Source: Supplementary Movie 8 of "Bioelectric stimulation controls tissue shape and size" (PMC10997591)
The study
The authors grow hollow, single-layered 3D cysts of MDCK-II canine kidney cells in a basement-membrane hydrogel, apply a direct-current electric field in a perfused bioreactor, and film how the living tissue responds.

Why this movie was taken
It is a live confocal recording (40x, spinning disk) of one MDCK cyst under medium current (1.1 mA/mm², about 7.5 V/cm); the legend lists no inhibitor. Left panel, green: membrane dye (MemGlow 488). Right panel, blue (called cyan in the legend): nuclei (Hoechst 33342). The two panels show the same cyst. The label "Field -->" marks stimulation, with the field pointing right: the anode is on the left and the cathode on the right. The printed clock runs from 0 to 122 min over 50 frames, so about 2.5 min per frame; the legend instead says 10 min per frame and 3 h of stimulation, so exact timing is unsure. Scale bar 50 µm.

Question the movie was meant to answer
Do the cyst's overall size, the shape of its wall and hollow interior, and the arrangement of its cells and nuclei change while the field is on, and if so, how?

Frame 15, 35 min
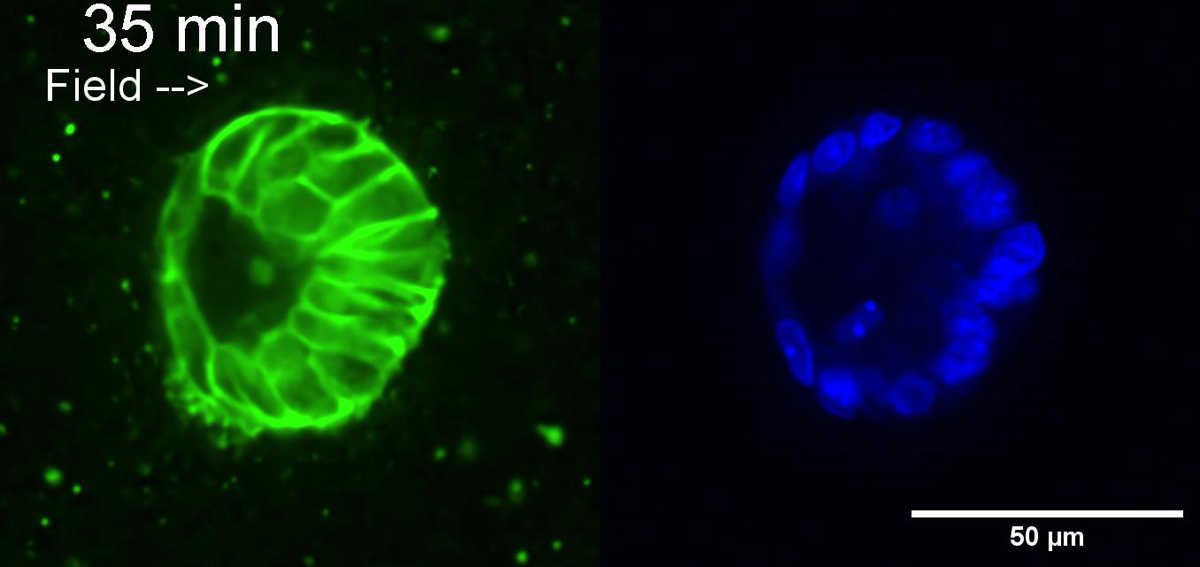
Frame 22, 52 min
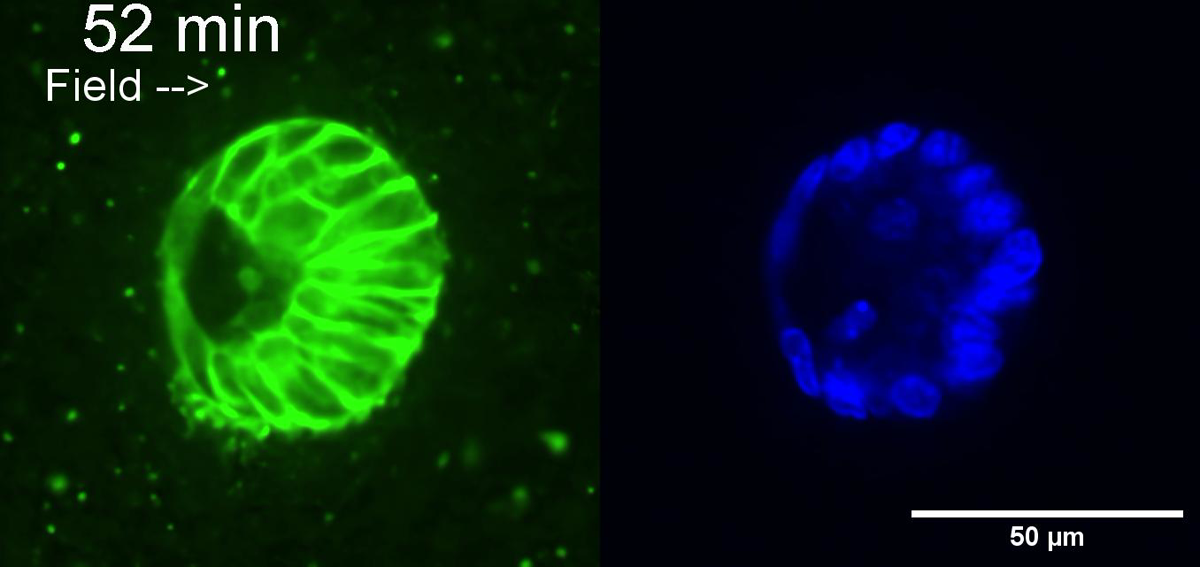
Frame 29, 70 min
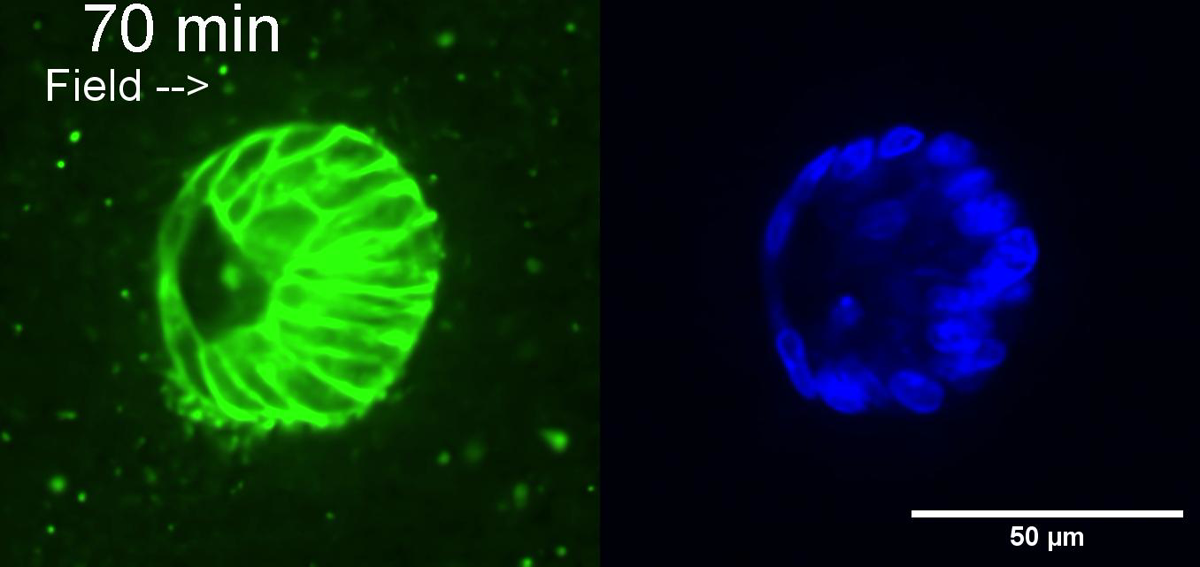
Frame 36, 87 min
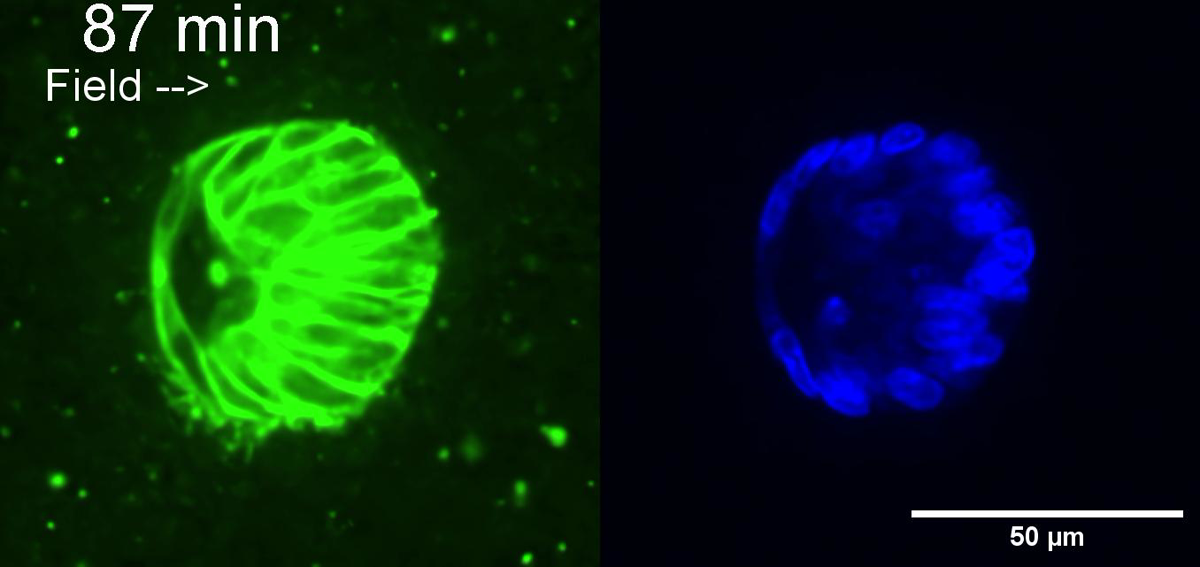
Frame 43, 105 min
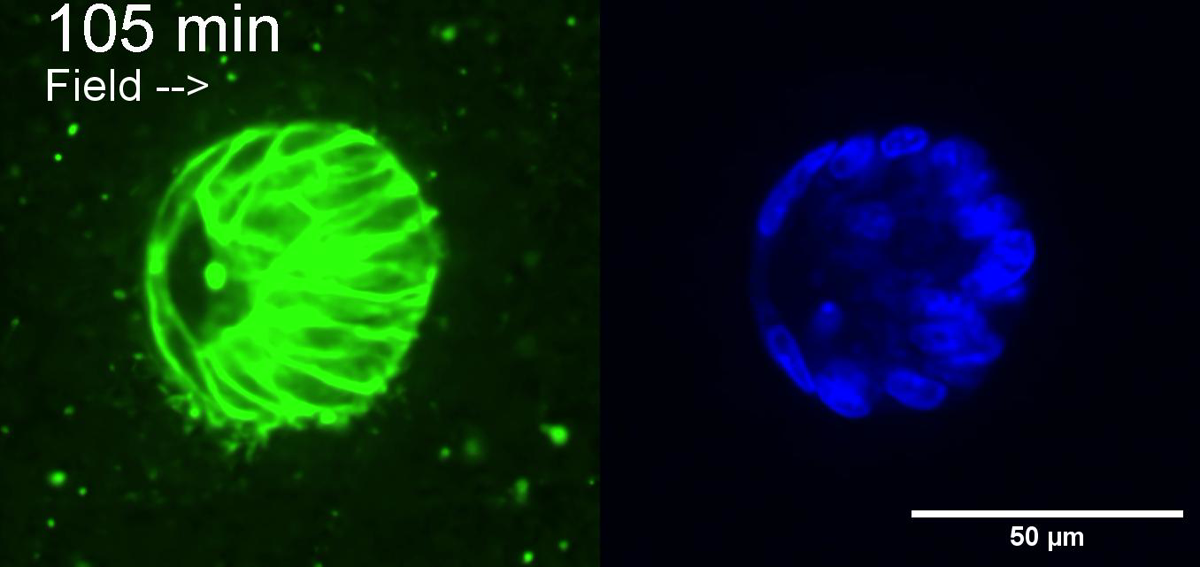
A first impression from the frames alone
Flank cells shear: basal ends lead toward the cathode while apical ends lag or move toward the anode. Seen: lateral borders on both flanks start nearly radial and become increasingly slanted, with basal ends nearer the cathode and lumen-facing ends nearer the anode. Lower anode-side cells end as long oblique strips. Nuclei slide cathodally for the first 50 min or so, while the apical front of the columns moves anodally. Inference: force is probably exerted at the basal surface against the matrix, with the apical junctional network dragged behind or held. Rigid translation would not produce this tilt, and uniform swelling would not readily do so. The notes tracked nuclei but not cell tilt.

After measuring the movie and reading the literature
Kidney cyst cells lean basal-end-first in electric fields
In one filmed hollow ball of kidney cells in an electric field, the outer (matrix-facing) ends of flank cell borders moved about 4 micrometres toward the negative side while points nearer the hollow ended up about where they began, so the cells lean; in a second ball the lean flipped when the field was reversed.

Two points first. The basal-force interpretation needs same-cell 3D tracking with apical and basal markers and an adhesion block; none exists in these files. And a test for lean beyond that expected from the lumen shift did not support it: tilt minus lumen-pointing angle rose in only 3 of 9 borders.

What is seen is still real. In the main movie, after removing stage drift with gel particles, I tracked nine lateral borders. At frame 13 basal ends had moved a median 16.5 px toward the cathode and inner ends 6.4; the basal end was ahead in 8 of 9. At frame 30 the medians were 21.7 px (about 4 µm) and -0.6 px, with the basal end ahead in 9 of 9, or 7 of 7 passing the forward-backward check. Five of nine inner ends had by then moved anodally, two of them barely. Motion begins by frames 5-9, earlier than the first reader said. Four inner points are mid-border, and the upper wall is cut obliquely from the start, so 'nearly radial at first' does not hold there. Direct tilt rose in 7 of 9 borders, median 18 to 24 degrees.

Movie 7, a second cyst, is the best control. Flank tilt is near zero in the second field-off frame, about +57 with field right, about -50 around the end of field left, and partly relaxes after switch-off. Absolute angles are overestimated, but the flip is visible by eye. Section angle or drift does not flip with polarity. Movie 12 shows the opposite lean by eye under PI3K inhibition, but its measured tilt does not change over time. Movies 1, 2 and 6 gave no reliable tilt. The measured repeat is therefore 1 of 5 movies.

Basal-led crawling fits the order of movement, and in Movie 7 frame 3 the lean precedes the lumen crossing the centre. But crowding, lumen shift and lean are geometrically linked, and Movie 7 tilt mostly follows lumen offset. I give basal drive 0.45 and geometry alone 0.4.

The source paper, the only paper I opened, partly contains this. It reports crowding, lumen shift, field reversal and PI3K reversal as electrotaxis, and SI Fig 15 plots junction orientation, with cathode-half junctions turning more horizontal. SI Fig 14 was read only as a legend. It does not compare basal with apical motion. What is left as new is small: a basal lead over time in one cyst, and signed tilt following polarity in another.

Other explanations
1. Geometry: crowding displaces the lumen and borders then point at an off-centre lumen, with no layer-specific force. For: tilt gain (median 6 deg) matches lumen-pointing gain (8 deg); 6 of 9 borders show no excess; Movie 7 tilt sign mostly follows lumen offset. Against: basal ends move first (+16.5 vs +6.4 px by frame 13); Movie 7 frame 3 leans before the lumen crosses centre. Sufficient alone: 0.4.

2. Oblique section, focus or 3D rotation. For: upper wall cut obliquely from frame 1. Against: Movie 7 flips sign on both flanks with polarity. As whole explanation 0.05; as contributor to the main movie's upper flank, likely.

3. Electrokinetic drag on the basal surface. Against: paper estimates about 2e-4 Pa, too small; it also reports opposite asymmetry with PI3K inhibition and in hiPSC cysts. 0.03.

4. Rigid drift or uniform swelling. Drift removed; little inflation. 0.02.

5. Later apical contraction or anodal push of the luminal side. For: after frame 20 several inner ends move anodally while many basal ends plateau; paper reports weaker asymmetry with blebbistatin. Possible second phase, 0.25, not exclusive.

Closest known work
PMC10997591 (source; the only paper I opened, and the nearest): same cysts; border orientation plotted, cathode-half borders said to turn horizontal, electrotaxis given as the cause. Left as new: basal vs inner displacement over time in 9 borders of 1 cyst, and signed flank tilt following polarity in 1 other cyst.

Not opened, search abstract only: PMC8784505 (JAM-A; MDCK collective migration and cryptic lamellipodia, flat culture, no field). PMC10925272 and PMC10896364 (models of electrotaxing monolayers, no apical-basal shear in the abstract). PMC2700972 (zebrafish EpCAM, basal protrusions, no field). Eight title/abstract searches returned no other paper on sheared cysts in electric fields; that is a limited search, not proof of absence.

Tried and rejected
First ellipse fits for Movies 7 and 12 were wrong in several frames; redone with hull outlines and synthetic controls. Movie 7 outlines still cut the thin cathodal wall in frames 8-9. Movie 12: outline is stretched in frames 1-4 and the measured tilt is negative from the first frame (-45/-40) and unchanged at the last (-41/-45), so no change is measured; I keep only the visible lean, contrary to my earlier draft. Movie 2: +27/+32 by frame 5 from -5/+4 at frame 2, in the expected direction, but it began at +19/+12 in frame 1 and then lost coherence; crop cuts the anode wall; not counted. Movie 6 (blebbistatin) is already +38/+29 at frame 1, reaches +62/+53, then incoherent; not counted. Movie 1 swings between about -70 and +84; not counted. Tracks L3 and basal U1 are unreliable; frames after 30 rejected for saturation. Drift rejected using gel particles.

